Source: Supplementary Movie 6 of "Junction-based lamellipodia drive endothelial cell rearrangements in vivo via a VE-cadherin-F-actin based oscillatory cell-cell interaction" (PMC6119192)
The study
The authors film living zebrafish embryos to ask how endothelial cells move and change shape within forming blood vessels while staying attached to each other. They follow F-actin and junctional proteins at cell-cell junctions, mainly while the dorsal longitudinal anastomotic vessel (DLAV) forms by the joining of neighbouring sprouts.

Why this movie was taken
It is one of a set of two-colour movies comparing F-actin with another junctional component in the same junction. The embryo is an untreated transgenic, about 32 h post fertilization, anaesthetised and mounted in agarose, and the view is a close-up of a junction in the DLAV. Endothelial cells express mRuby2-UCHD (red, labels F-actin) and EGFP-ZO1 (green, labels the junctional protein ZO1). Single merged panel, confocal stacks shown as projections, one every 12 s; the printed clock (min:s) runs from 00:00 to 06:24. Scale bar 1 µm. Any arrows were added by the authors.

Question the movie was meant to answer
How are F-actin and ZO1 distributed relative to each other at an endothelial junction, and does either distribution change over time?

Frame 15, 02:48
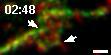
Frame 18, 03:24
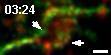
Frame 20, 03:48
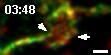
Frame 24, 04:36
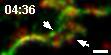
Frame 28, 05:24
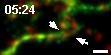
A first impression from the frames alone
Weak ZO1 appears ahead of F-actin at the place the finger later occupies. Seen: at 03:24 a faint, nearly actin-free ZO1 patch lies beyond the front, and at 03:36 a spike carrying both labels points to almost the same place. At 04:12 the tip of the front is again ZO1-rich, and from 04:36 to 05:00 a mixed finger occupies that site. ZO1 is also outermost at 02:24 and in the last frame. Inference: ZO1 may mark or seed the next foothold, possibly on the neighbour's side, and the actin protrusion then finds it. The usual expectation is that actin pushes first and scaffold follows. The patches are dim, so this is suggestive only.

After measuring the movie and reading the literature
ZO1-rich rim during one protrusion; seeding unproven
While one sheet-like protrusion grew at a zebrafish vessel-cell junction, the junction protein ZO1 was enriched at its outermost edge in 6 of 7 frames and once appeared as a faint patch just ahead of it, but one such event cannot show that ZO1 marks where the protrusion will later settle.

First, what fails. The claim that ZO1 marks or seeds the next foothold rests on one patch, and its test is not significant: random placements ahead of the front match its later overlap in 14-24% of cases. No second ZO1/actin movie is available, and cell of origin, depth and scan order cannot be checked here.

Endothelial cells in the forming DLAV push out a small lamellipodium (JBL), make a second junction at its front and draw the old one up to it. The paper's order is actin and VE-cadherin first, ZO1 later. The first reader asked whether ZO1 can come first.

The sighting is real. In 1 of 33 frames, at 03:24, a ZO1 patch (mean 36, actin 7) sits 0.55 µm beyond the front, where both channels were blank before. The 03:36 spike, the 04:12 tip and the rims at 02:24 and 06:24 are also in the pixels. But a dim sheet with both labels had nearly reached the site 12 s earlier, and a faint bridge joins patch and front. Its actin is low rather than absent.

The later history is unhelpful to seeding. The finger's tip covers about half of the site at 04:48, then an actin patch almost without ZO1 lies there, and from 06:00 nothing does. On the other side, 1 of 22 actin-only patches is later overlapped by both labels, against 1 of 1 for ZO1, but most of those lie far from the path.

What survives is a rim. In frames 13-19, as the JBL extends, the outermost 4 px are ZO1-enriched in 6 of 7 frames (mean +0.19), while two control junction edges show none (-0.02 and 0.00). In frames 20-33 this ends: 4 of 14 enriched, 6 reversed. The cause is untested. ZO1 slightly leading would fit. So would ZO1 being recorded a few seconds after actin: a weak time asymmetry (-0.111 ± 0.047) is also present at the top junction, though the old junction has the opposite sign.

The source text says ZO1 followed actin in 9 movies, yet its Fig. 5d sketches of this movie draw ZO1 outside actin at 36, 108 and 144 s, and a referee doubted the early-phase statement. Fig. 6e shows ZO1 without actin and cannot decide. ZO-1 at tips of free filopodia is known in neurons. This leaves a modest text-figure mismatch in one JBL. Simultaneous imaging every 2-3 s with mosaic ZO1 would decide it.

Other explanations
1. ZO1 marks or seeds the next foothold (about 8%). For: 1 of 1 patch later half-covered by the finger's tip; in the JBL at frames 13-23 actin fits the previous ZO1 frame better than the next (asymmetry -0.111 ± 0.047). Against: chance overlap 14-24%, the finger is transient, an actin-only patch follows at the same place, and asymmetry is absent in frames 1-12 (-0.019 ± 0.033).
2. ZO1 scanned a few seconds after actin in each 12 s stack (about 17%). For: same asymmetry, also at the top junction in frames 13-23 (-0.058 ± 0.025); edge lead rises with front velocity (r = 0.51, noisy); rim enrichment is confined to the extending phase. Against: old junction has the opposite sign (+0.042 ± 0.019). Scan order not found in the Methods passages read.
3. Patch in the neighbour cell or another depth (about 7%): untestable in a projection with both cells labelled.
4. Noise or compression (about 3%). Against: only such green patch in 33 frames, 67 px, blank before.
5. Red bleaching: R/G at the old junction falls from about 0.95 to 0.6. It may feed the late frames 31-33; it cannot explain frames 13-19, where control edges are flat.

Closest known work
Nearest opened: PMC3788765 (passages read). ZO-1 is concentrated at the tips of free dendritic filopodia, without nectin/cadherin components, in cultured hippocampal neurons, and its level changes filopodia and contact numbers. Same: ZO1 at a free protrusion tip before contact. Differs: neurons, fixed staining in the passages read, no order against actin.
PMC6119192 (source, opened): same movie; sketches show ZO1 outermost, text says it follows actin.
PMC11564304 (opened, passages): same DLAV lines; distal myosin at JBL; no ZO1 ahead of actin found.
PMC8380458 (opened, passages): Rasip1, ZO-1 staining; no such timing.
Abstracts only: PMC5738342 (actin-driven JAIL form first, then new VE-cadherin sites), PMC12967520 (ZO-1 aggregates without cadherin-catenin), PMC11324514 (condensed ZO-1 surface layer).
Left as new: only a measured ZO1-rich rim in the extending phase of one endothelial JBL, already visible in the authors' sketch.

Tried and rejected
Tests that came out against or undecided: seeding by shuffled positions, 14-24%, not significant; constant ZO1 lead by rightmost pixel, threshold-dependent, mean -0.7 px, 14 of 24 frames positive, abandoned; edge enrichment after frame 19, 4 enriched and 6 reversed of 14; time asymmetry, weak and also present at the top junction. Could not be run: repeat in a second ZO1/actin movie, cell of origin, depth, scan order. Fixed: the first shuffle gave undefined means, replaced by a check. Static channel offset: best shift (0,0) pooled and in frames 17-25, but 1-2 px in some other frames. Whole-stack lag: rejected. Duplicated frames: none. Positive controls: edge measure finds actin ahead of VE-cadherin in Movie 5; lag test finds a simulated half-frame lag. Negative control: two junction edges show no ZO1 rim in frames 13-19.

